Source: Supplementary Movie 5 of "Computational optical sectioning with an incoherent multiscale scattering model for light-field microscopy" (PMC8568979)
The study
The authors develop a computational reconstruction method for light-field microscopy, called quantitative LFM (QLFM), which models out-of-focus fluorescence, scattered light and system aberrations. They test it on beads, a tumour spheroid, Drosophila, zebrafish larvae and mice.

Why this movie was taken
It compares two reconstructions of calcium imaging in the cortex of an awake, head-fixed adult C57BL/6 mouse. Neurons express the calcium sensor GCaMP6s (AAV9-hSyn virus; brighter when calcium rises). Left: traditional LFM; right: QLFM. Both are 3D renderings in false colour, dark red to white with increasing photon number; the two colour scales differ (0-391 left, 0-223 right). Objective 40x/1.0 NA, water immersion. The same mouse is shown at different depths: the first frame is labelled z = 240 µm, the last z = 280 µm. The printed clock runs from 0.00 s to 77.27 s; it probably restarts at the second depth, but this is not stated. Playback x4. Scale bar 100 µm.

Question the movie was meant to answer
How do the two reconstructions compare in showing neurons and their calcium signals at each depth?

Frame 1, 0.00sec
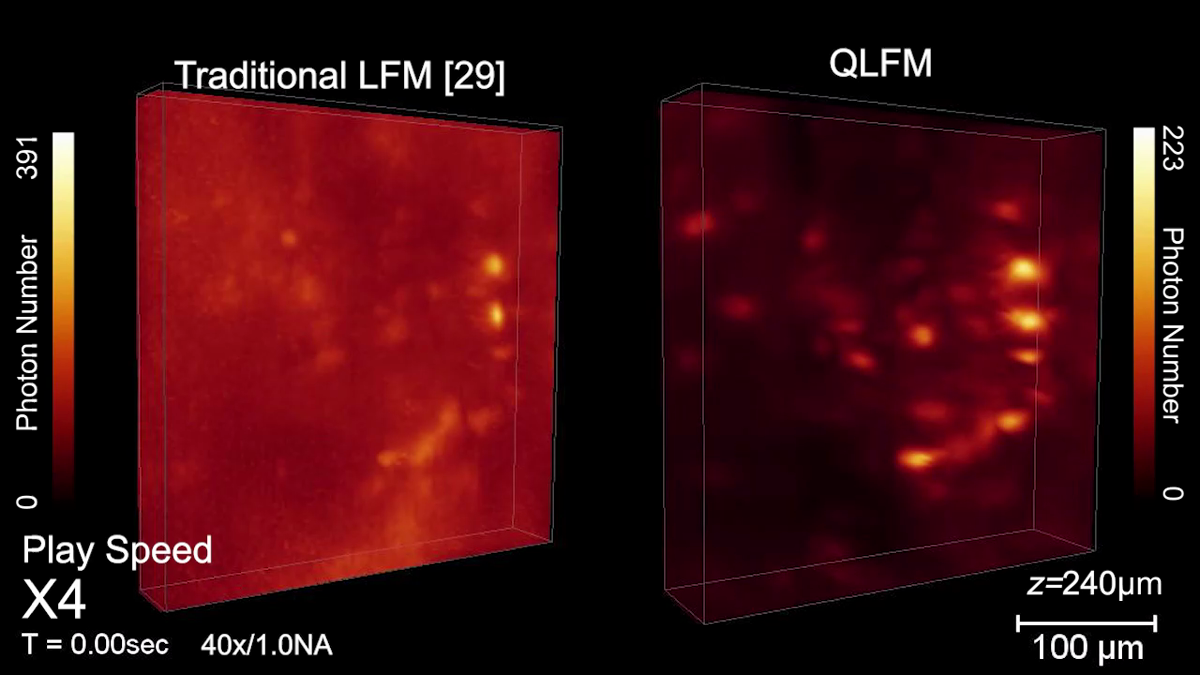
The tissue is the cortex of an awake mouse, about 240 µm down, where layer 2/3 would be expected in most mouse cortical areas. hSyn drives GCaMP6s in neurons, both excitatory and inhibitory. When a neuron spikes, voltage-gated channels admit calcium, GCaMP6s binds it and brightens; pumps and exchangers then clear the calcium. In other work the sensor rises over roughly a hundred milliseconds or more and decays over a second or so, so bursts blur into one slow transient. Axons and dendrites packed between the cell bodies carry the sensor too, and their light, together with fluorescence from other depths scattered by the tissue, forms a haze over each soma. The experiment asks whether modelling that light recovers individual neurons and their transients.

At time zero only a few neurons are strongly fluorescent. Two neighbouring compact sources, probably somata, dominate both reconstructions, and an elongated structure below them could be a process or several blurred cells. QLFM separates a couple of dozen compact sources of widely varying brightness from a dark surround, whereas traditional LFM leaves most as faint patches in a nearly uniform glow. One frame cannot tell a firing neuron from one with high expression or resting calcium; only brightness changes over time will.

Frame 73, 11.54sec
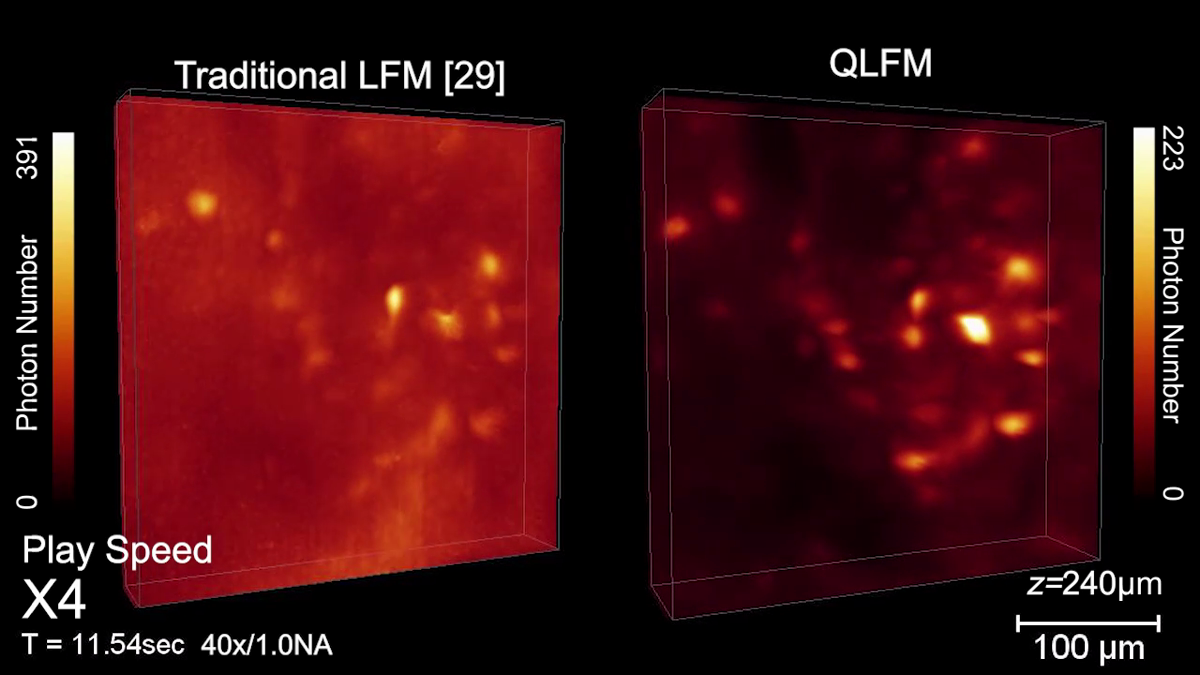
A brief shared calcium rise gives way to different neurons firing in turn, and the changes now separate firing from mere expression. Between about 3.5 and 4 s the upper of the two starting neurons, a soma just below the pair, the lower soma and the elongated structure all jump, and traditional LFM's haze strengthens. Shared input reaching somata and neuropil would fit, though movement could contribute. The lower member of the pair does not join: it fades steadily, so much of its early light was calcium that has since been cleared.

Between about 5.8 and 8 s several previously dim cells switch on at different moments, including a bright soma just inside the pair and another far across the field. Axial movement of the awake brain should shift neighbours together, so these staggered rises point to separate calcium transients. The soma inside the pair brightens in steps, near 7.5 and again near 10 s, as expected if a second burst adds calcium before the first load is cleared.

One new cell looks teardrop-shaped in traditional LFM, like a soma with a proximal dendrite, but QLFM shows a second compact source just below, so the tail may partly be a neighbour. The soma inside the pair reaches the top of QLFM's scale yet is modest in traditional LFM.

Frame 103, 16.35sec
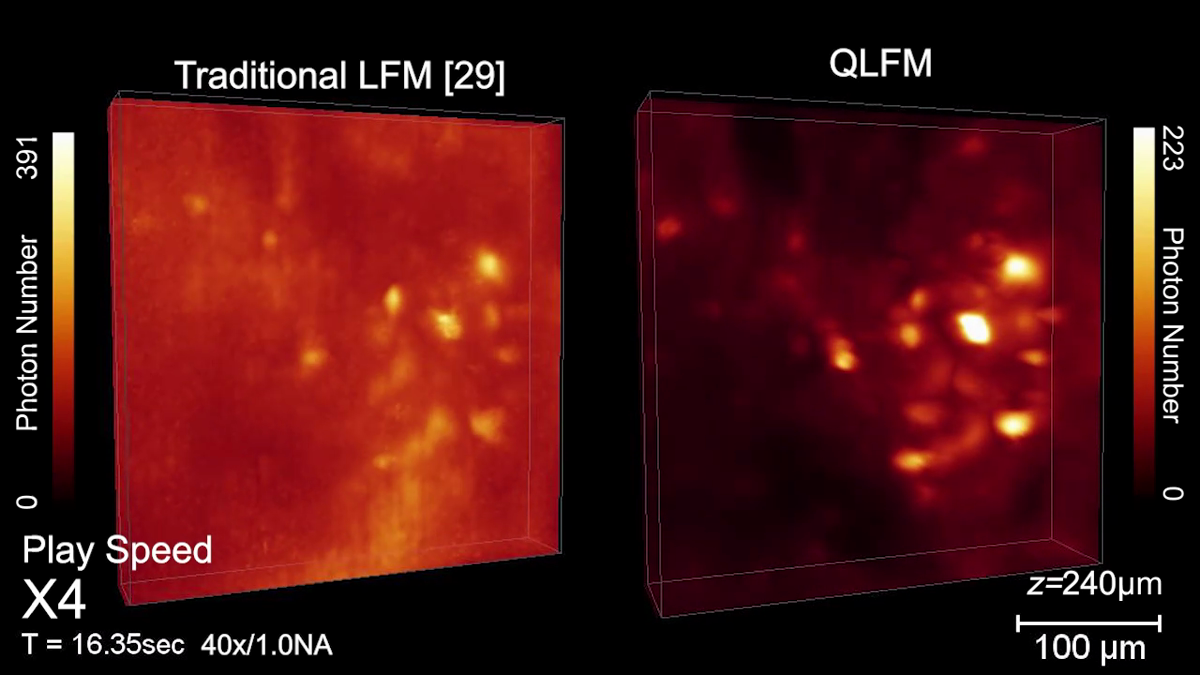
Several neurons raise their calcium nearly together between about 15.4 and 16.7 s. In QLFM the remaining bright member of the original pair, the lower soma and a compact source across the cluster all jump, and faint sources emerge between them. The diffuse glow in traditional LFM strengthens by about a fifth, as expected if axons and dendrites joined in, although scattered light from other depths would look similar. Shared input, perhaps linked to movement or arousal, could drive this, but behaviour is not shown.

Before this, activity was local. A small soma beside the pair flared near 12 s and then faded, and the soma inside the pair gained another step between about 12 and 13 s: traditional LFM, which is not saturated there, brightens while QLFM's saturated core grows. This staircase supports repeated bursts rather than high resting fluorescence alone.

That core then shrinks through the shared rise, and the distant soma and the teardrop cell dim as well. These opposite changes argue against a simple overall brightness shift, though axial brain movement could contribute to the late event.

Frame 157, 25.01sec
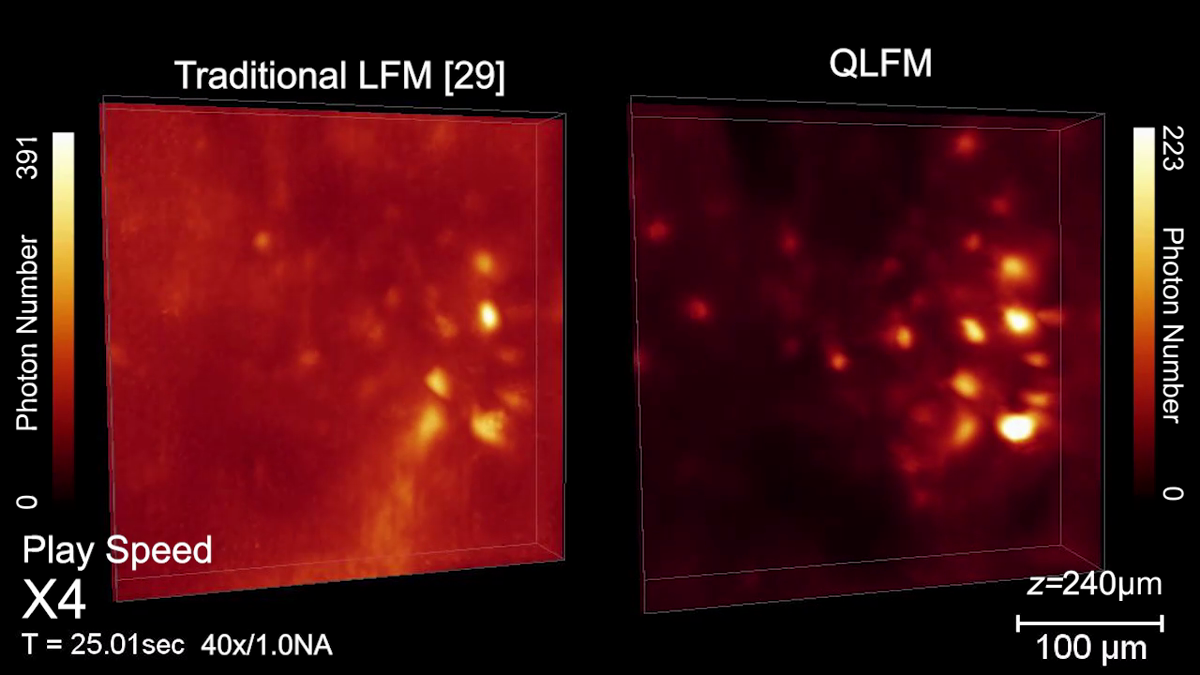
A second broad rise follows the event at 16 s, and then single neurons in the cluster fire in a staggered wave. Traditional LFM's haze dips near 18 s, climbs again by 20 s and falls after about 22 s. Around 21 s the whole tissue shifts by about 2 µm and back, so brain movement accompanies this rise; movement-related input to neuropil and a change of focus are both possible. The compact source across the cluster stays lit in traditional LFM until about 21 s and then fades.

Other neurons fire on their own schedules. One above the pair and one far across the field light up by 18 s, then fade gradually; a small soma peaks near 22 s. The faded member of the original pair recovers in two steps, near 19 s and, more strongly, near 24 s, so the same cell probably fired again. By 23 s two adjacent sources below the pair switch on. The lower soma, which touched QLFM's ceiling near 17 s and then dimmed, returns to it by about 22.8 s and its saturated core grows until about 25 s. The soma inside the pair drops below the ceiling, so much of its long brightness was probably raised calcium, not just high expression. These somata rise as the haze falls, favouring local activity over a general brightening.

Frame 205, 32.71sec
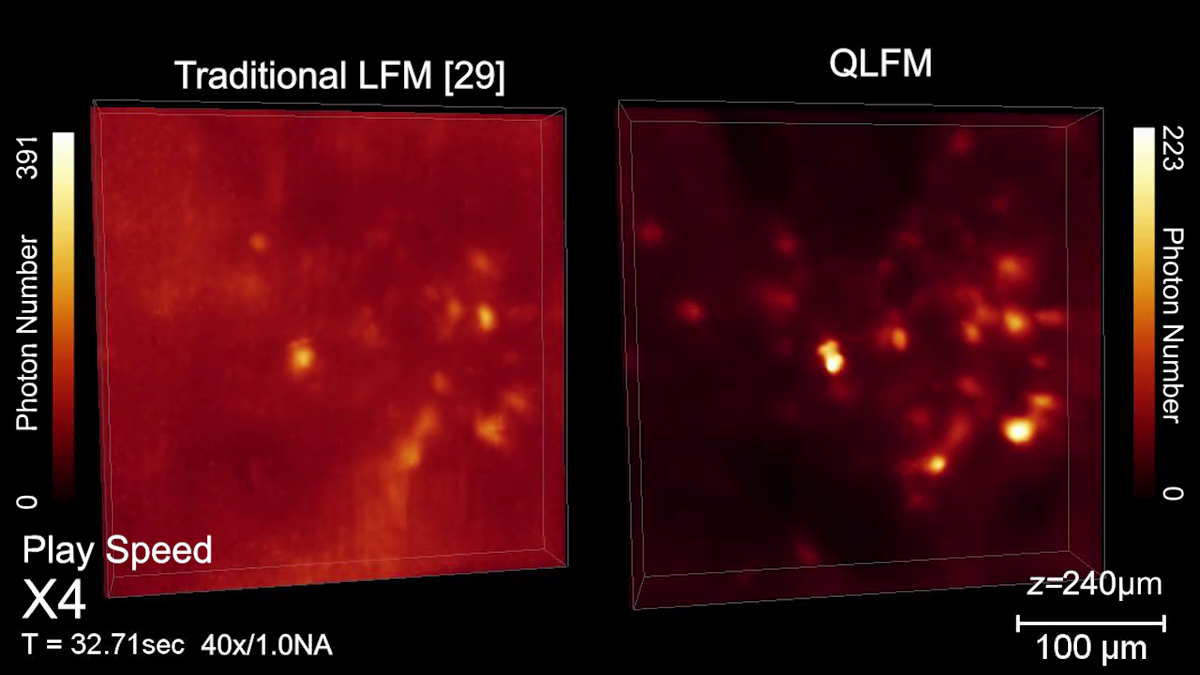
Calcium activity now shifts out of the cluster as the cells of the second wave recover. The neurons in the upper cluster and the two adjacent sources below the pair lose light gradually over several seconds, as pumps and exchangers clear calcium and GCaMP6s releases it. The lower soma stays near QLFM's ceiling, though its saturated core shrinks, so it is probably declining or firing less.

New transients arise locally. By 27.6 s a source lights up beside the pair, and another at the end of the elongated structure, which dims and then peaks again near 30 s, suggesting a second burst. After about 30 s a dim soma toward the field's centre rises steeply, reaching the ceiling by 32.7 s; this continued climb suggests repeated spikes. QLFM resolves a smaller lobe joined to it, either a neighbouring cell or a proximal dendrite, while traditional LFM blurs both into one spot. Such a local rise is hard to explain by whole-brain movement.

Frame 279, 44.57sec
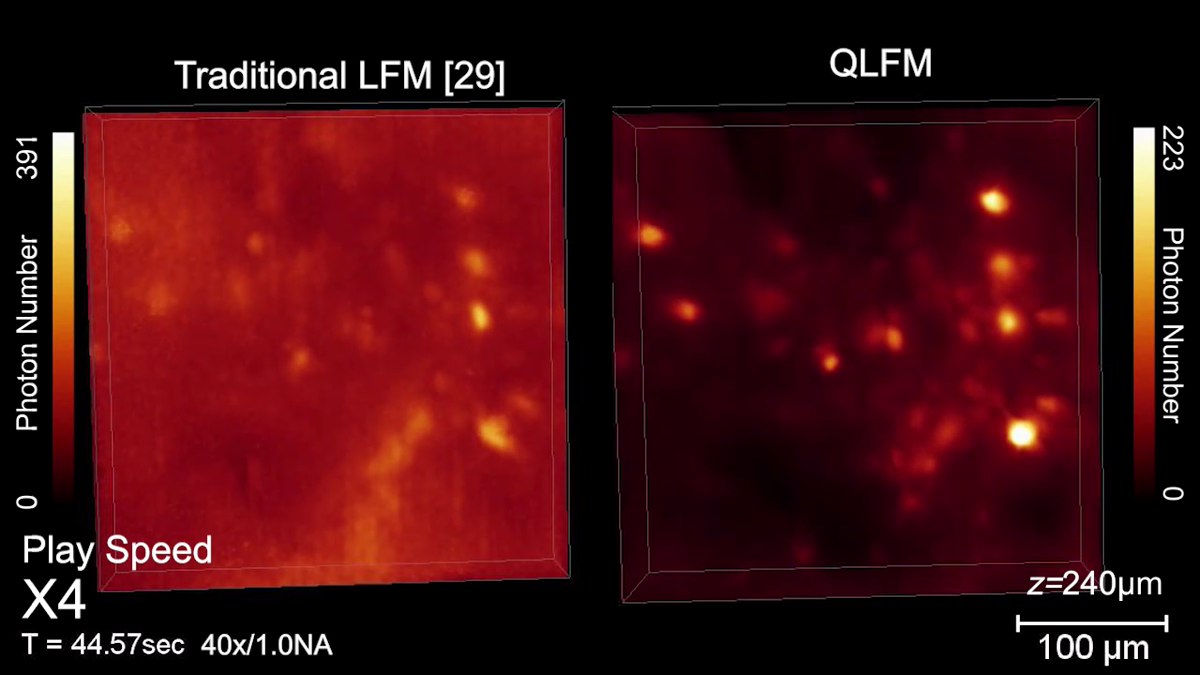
Neurons along one side of the cluster raise their calcium one after another, while those of the last episode recover. The pair member that fired near 24 s jumps again by 35.6 s, the upper-cluster soma follows near 37.5 s, and the neuron above it, barely visible before, appears by 40 s and climbs in steps close to QLFM's ceiling by 44.6 s, probably through repeated bursts. This order could be chance rather than signal passing between them, and the first cell fires again near 40 s.

Far across the field, one neuron brightens between about 35.6 and 37.5 s, fades over several seconds and rises again near 44 s. Its neighbour switches on near 37 s, close to the first cell's peak, then more strongly by 42.3 s, so the two are only loosely coupled.

The central soma fades over many seconds and its lobe becomes faint sooner, though saturation hides the soma's early decline, so the lobe could still be a second cell or a dendrite. The lower soma's saturated core nearly vanishes by 34 s, expands by 37 s, disappears near 43 s and expands again by 44.6 s, so this cell was probably firing in renewed bouts. Traditional LFM keeps a diffuse band near the elongated structure while QLFM's sources there dim, so that band is probably largely out-of-focus or scattered light.

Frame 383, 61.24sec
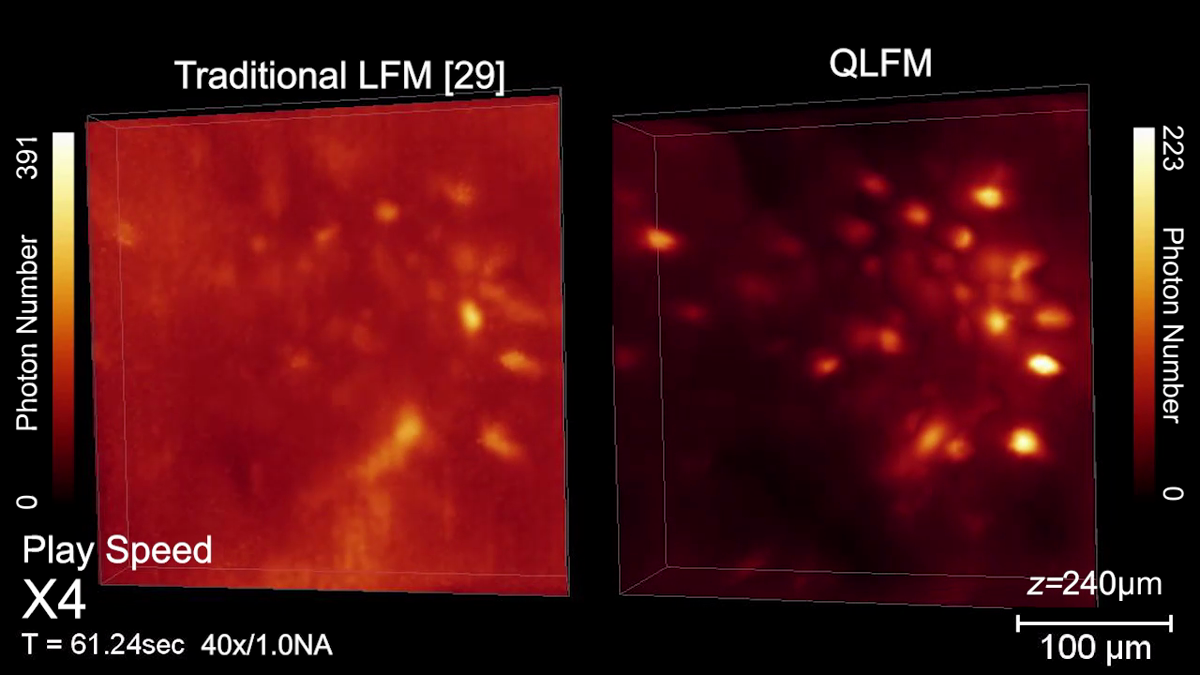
The active population widens: several neurons in the cluster raise their calcium in a staggered wave while earlier ones recover. At 48.7 s every source in both reconstructions jumps together by about 2 to 3 µm as the haze strengthens, so the brain moved, probably with the animal; the bright somata hardly change intensity then, which favours calcium as the cause of their other changes.

The central soma dims until about 51 s, flares with its lobe by 52.9 s, and in QLFM flares again near 55.8 s before fading. These joint rises modestly favour a dendrite of that cell, though a co-active neighbour remains possible. The pair member in mid-cluster dims, then rebounds by 55 s. The soma just below the pair, dark for many seconds, climbs in separate steps near 54, 58 and 60.6 s to near QLFM's ceiling, as expected from successive bursts. By 58 to 61 s, several dim upper-cluster sources brighten too, suggesting shared input, although the rotating view may help separate overlapping cells.

In the elongated structure, the lower end lights up by 50 s and the upper end by 55 s, which favours several cells over a single process. Because QLFM recovers sources here, the diffuse band in traditional LFM contains more local activity than I suggested. The lower soma's saturated core grows once more near 51 s and then shrinks away, so its calcium is probably falling by the end.

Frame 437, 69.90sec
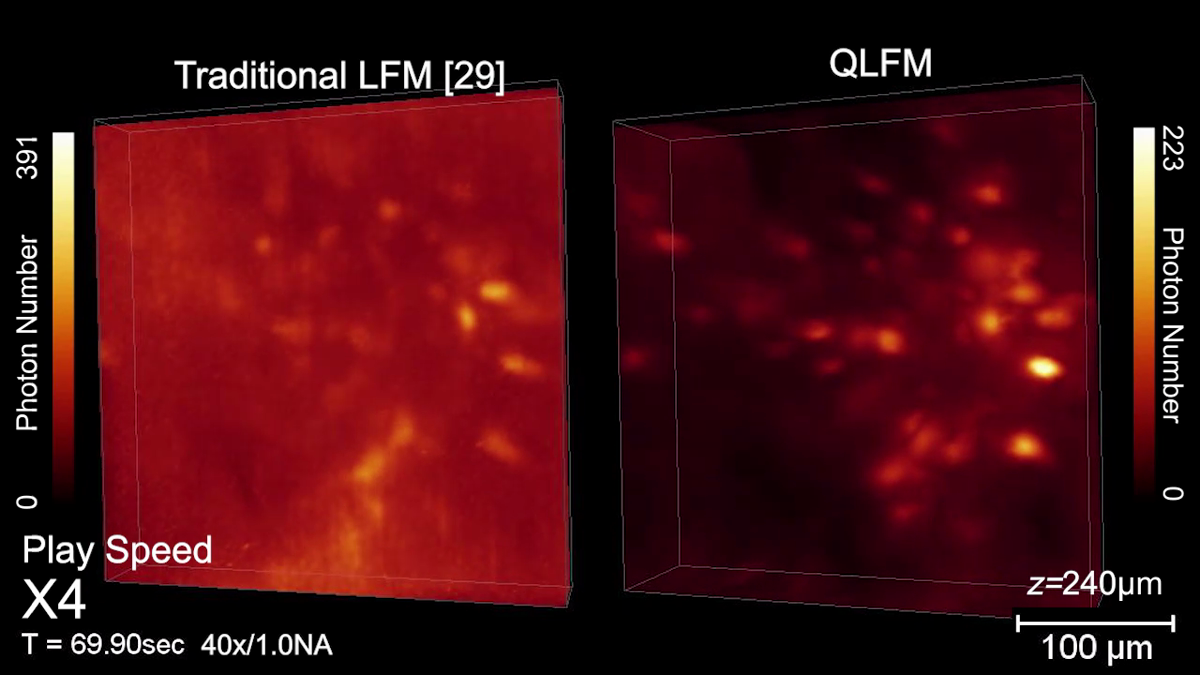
A local group of neurons at the field's edge raises its calcium almost together, then spends the next seconds clearing it. By 62.2 s a soma beneath the upper cluster's patch has flared in both reconstructions; in QLFM its immediate neighbours brighten too and the saturated core of the brightest soma expands. Traditional LFM's haze strengthens over the same second or two, and a few upper-field neurons outside the group rise modestly, so part of the drive may be shared more widely. The lower soma and the far neuron do not rise with it, however, which argues against a simple overall brightening from movement. Spillover from the brightest cells could enlarge their neighbours' apparent response. The group then fades gradually to 69.9 s, consistent with slow calcium clearance and GCaMP6s unbinding, while the brightest core shrinks again.

Other cells keep separate timing. A small upper-cluster soma peaks near 61.5 and again near 64 s. In the elongated structure, the lower end and a source below it light up by 67 s while its upper part dims, further favouring several cells; traditional LFM blurs them into a band that could suggest a signal travelling along one process. By 69.9 s a compact source toward the middle of the cluster has switched on.

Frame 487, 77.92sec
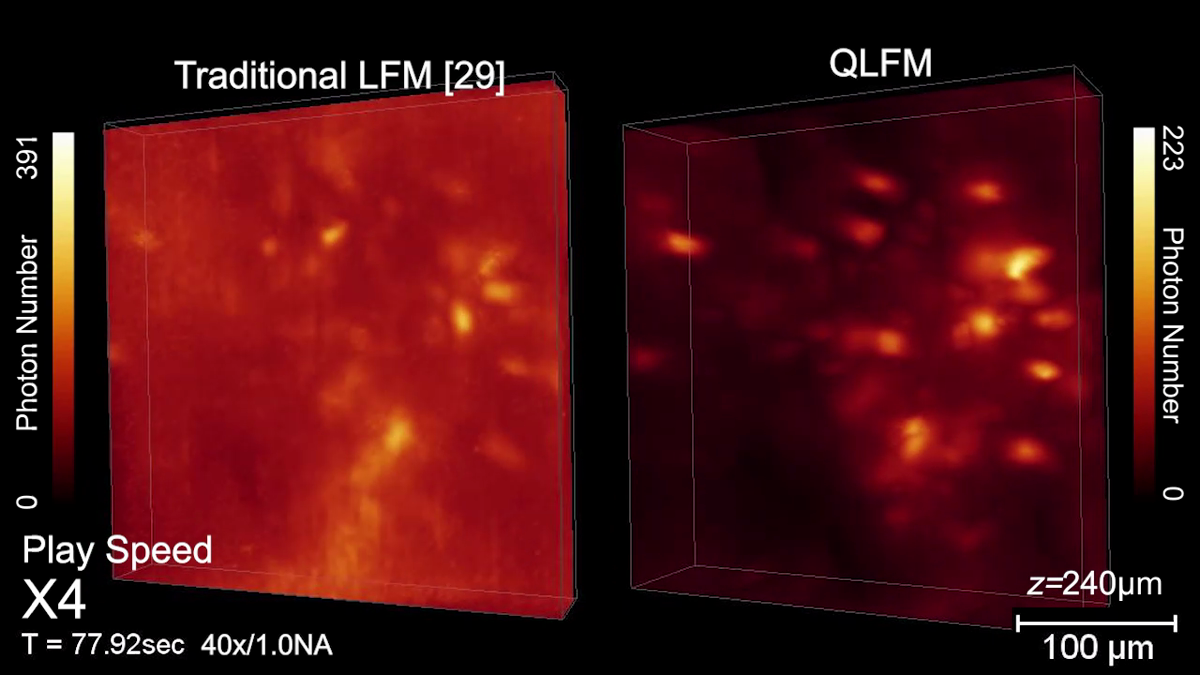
Two patches of neurons roughly 130 µm apart raise their calcium together, partly recover, then rise together again, which suggests a recurring shared input. The upper-cluster patch jumps from dim to near QLFM's ceiling by about 71.8 s, along with the upper end of the elongated structure. Both fade over the next five seconds as calcium is cleared, and both brighten again by 77.9 s. Traditional LFM's haze also strengthens at that second rise, though hardly at the first, so neuropil activity or axial movement could contribute. However, the lower soma dims steadily throughout, arguing against a simple overall brightening. The patch's brightest part has two joined lobes that rise together, either touching somata or a soma with a thick dendrite.

Elsewhere, two neurons outside the cluster switch on within about 1.6 s of each other, by 76.6 s. QLFM shows both as compact sources, whereas traditional LFM shows one clearly and the other as a faint patch. The small source toward the middle of the cluster has lost most of its light by 72.5 s, consistent with a brief burst.

